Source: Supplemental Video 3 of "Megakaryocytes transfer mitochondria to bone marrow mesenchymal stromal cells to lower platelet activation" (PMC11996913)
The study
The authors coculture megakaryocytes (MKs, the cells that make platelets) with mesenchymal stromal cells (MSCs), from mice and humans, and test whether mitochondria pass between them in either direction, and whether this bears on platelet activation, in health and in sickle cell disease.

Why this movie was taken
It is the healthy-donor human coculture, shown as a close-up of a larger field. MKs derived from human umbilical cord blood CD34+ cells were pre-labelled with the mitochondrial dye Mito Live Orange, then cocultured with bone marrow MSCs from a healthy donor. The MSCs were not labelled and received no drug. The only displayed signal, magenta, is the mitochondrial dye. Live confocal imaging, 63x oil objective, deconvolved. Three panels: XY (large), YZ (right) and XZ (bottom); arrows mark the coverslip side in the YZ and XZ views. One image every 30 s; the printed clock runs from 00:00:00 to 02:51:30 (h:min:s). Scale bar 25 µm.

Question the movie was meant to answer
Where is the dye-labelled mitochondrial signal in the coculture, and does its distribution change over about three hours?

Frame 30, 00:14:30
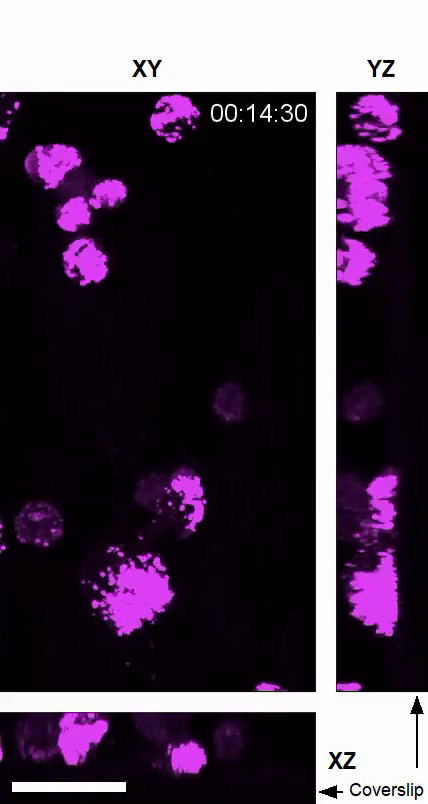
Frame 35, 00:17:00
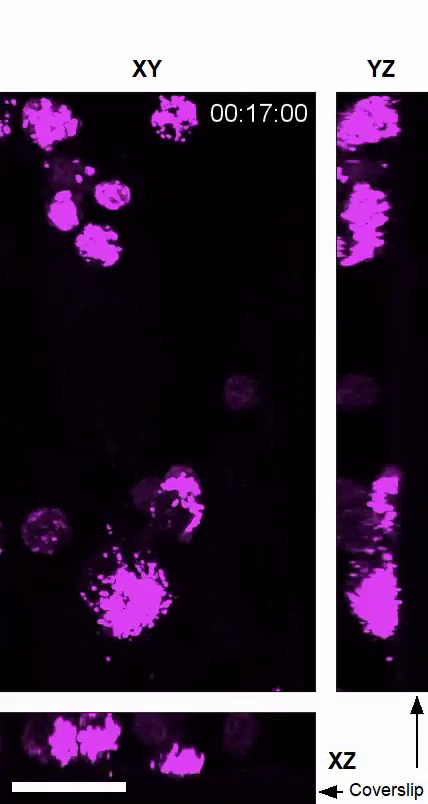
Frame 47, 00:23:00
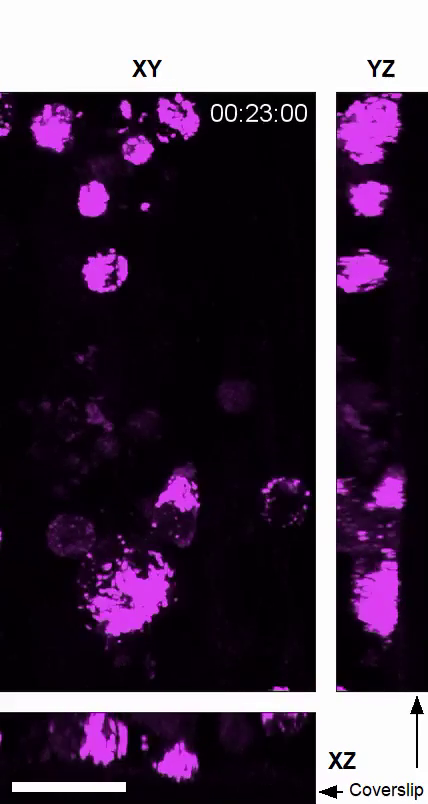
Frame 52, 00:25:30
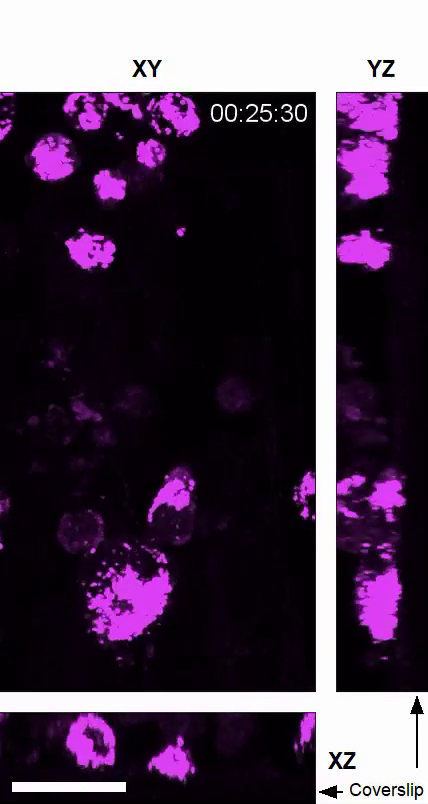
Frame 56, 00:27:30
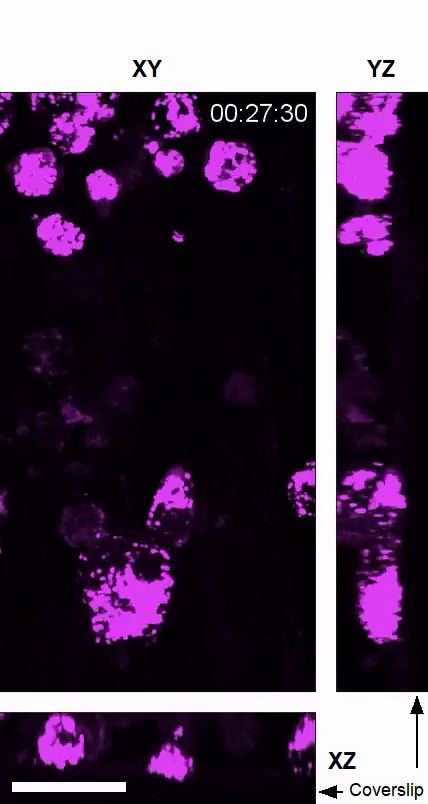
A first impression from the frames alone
Unlabelled stromal layer changes from diffuse haze to a moving mitochondria-like network on many tracks at once. Seen: the coverslip zone is dark at the start, hazy by about 00:14-00:41, beaded by 00:48-01:09, then filled with bending threads that brighten smoothly to the end, some on tracks touching no MK. Established: mitochondrial dyes can leave loaded cells and collect in polarised mitochondria of neighbours. Inference: haze first, then many tracks brightening in parallel, fits dye redistribution into resident MSC mitochondria better than arrival of discrete MK organelles. It would make dye-based transfer readouts in this coculture ambiguous. Some organelle transfer could be hidden beneath.

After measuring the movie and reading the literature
Dye probably spreads into stromal cells' own mitochondria
In one three-hour recording of dye-loaded megakaryocytes on unlabelled stromal cells, 298 of 302 measured patches brightened, going from haze to mitochondria-like threads; this looks more like dye entering the stromal cells' own mitochondria than like mitochondria being handed over, but no two-label test of that was available.

The decisive test is missing: no movie carries both a protein label and this dye, and there is no conditioned-medium, transwell or MSC-only control. What follows separates what is seen from its cause.

Dye-loaded megakaryocytes (MKs) are placed on unlabelled bone marrow stromal cells (MSCs). The first reader was right about what is visible. The layer at the coverslip starts almost dark, becomes hazy, and fills with bending threads that brighten to the end. Signal outside MKs rises about threefold; the lowest rows of the YZ view rise from about 6 to 96. In one MK-poor window texture relative to signal stays near 0.33 until frame 106, then reaches 0.74; a dimmed, compressed late frame still shows threads.

In the full-field version, 298 of 302 tiles brighten, unrelated to mean MK distance. But loading is staggered (half-rise 37-136 min), some tiles rise in steps, haze does not lead texture in every tile, and there is a weak gradient near MKs.

The clearest evidence is one flat MSC in Video 6: haze surrounds a dark nucleus, and within about half an hour the same outline holds a network. Delivered organelles should appear first as discrete objects; dye should enter the whole cytoplasm and then concentrate. Video 5 looks alike, though only about 93 of its 165 tiles brighten clearly, and Video 6 MKs partly regain brightness. The genetic-label Video 1 shows no fill, but its 15 min is too short to weigh much, because the main movie barely changes in that time.

The source paper calls these movies mitochondrial transfer and counts acquired mitochondria from such recordings (Supplemental Fig 8). I found no discussion of leakage. Its Supplemental Fig 1 is suggestive: with a related dye, MKs alone lose about three quarters of their stain and MSCs rise about a thousandfold, against 1.2-1.6-fold for the genetic label, on different baselines.

The same behaviour, with the two-label control, is published for astrocytes and neurons and, contact-dependent, for other cells. What remains new is the cell pair, dye and time course. The paper's genetic and transplant evidence stands, and some organelle transfer may lie beneath the dye.

Separately, the supplied files for Video 6 (hemin) and Video 7 (Gap19) are overlapping views of one recording (0.986 at zero lag). I cannot tell which label is wrong. Video 7 therefore cannot serve as a Cx43-block control, and independent repeats number two.

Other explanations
A. MK mitochondria move in and fuse with MSC networks (authors' reading) as the main source: about 0.11. For: PhAM signal in MSCs (Fig 1E, about 3.5 fold), lower PhAM in Cx43-flox MSCs (Fig 3C), transplants (Fig 1G-H), photoconversion (Video 2 legend; movie not opened), near-MK gradient. Against: nucleus-sparing haze first (1 cell followed), 298 of 302 tiles filling, no tile trend with MK distance. As a minority process it is not excluded.
B. Dye by contact, gap junction or nanotube rather than through medium: a sub-case of the claim, route undecided. For: contact dependence of MitoTracker (PMC10917768), mild gradient. Against: no tile trend; but MKs roam and every tile's mean distance is under 106 px, so the test is weak.
C. Free dye carried over with the MKs: a sub-case; washing not described in the passages I read.
D. Noise, compression or deconvolution making haze: about 0.02 as a full account; deconvolution untested.
E. Focus drift or light-induced MSC autofluorescence: about 0.02. The coverslip layer stays inside the z-range; no MSC-only imaging control exists in the files.
F. Bleed-through from MSCs stained with PKmito Deep Red (Methods mention such cultures): unlikely; the layer is dark at the start of the main movie.

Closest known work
NEAREST: PMC13030966 (opened). Astrocytes with GFP-labelled mitochondria plus MitoTracker: dye, not GFP, reaches neuronal mitochondria within minutes, also from conditioned medium, and also with TMRM, MitoTracker Green and Deep Red. Same phenomenon, with the decisive control that is missing here. Left as new: only the cell pair (human MKs and MSCs), the dye (Mito Live Orange) and the one-field extent and time course.
PMC10917768 (opened): MitoTracker Red transfer is not mitochondrial transfer (macrophages, 293T, red cells); contact-dependent, blocked by transwell.
PMC12209926 (opened): no donor mtDNA in human MSCs after transplant (9 patients) or leukocyte coculture; warns about potential-based dyes. No imaging, no MKs.
PMC8161535, PMC9907107 (abstracts only): PK Mito cyanine dyes. That Live Orange Mito belongs to this family is recalled, not checked.

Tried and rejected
- MK-distance test (rise and half-time): no tile trend, but pixel bins show a weak gradient and MKs are everywhere; not proof of a medium route.
- Mass balance of MK loss against MSC gain: MK display saturated early; Video 6 MK brightness partly recovers.
- Dimmed late frame as a haze control: does not reproduce the haze, but cannot model raw noise or deconvolution.
- Simultaneity and strict smoothness: rejected (half-rise 37-136 min; 10-min steps up to 0.73 of the rise at the 90th percentile).
- Haze-before-texture as a rule for every tile: rejected (lag quartiles -6 to 20 min).
- Video 1 as a strong negative: rejected; 15 min is too short, since the main movie barely changes in that time.
- Video 7 as a Cx43-block control: rejected, shares frames with Video 6.
- First registration of Videos 6 and 7 capped scale at 1.04; replaced by a check.

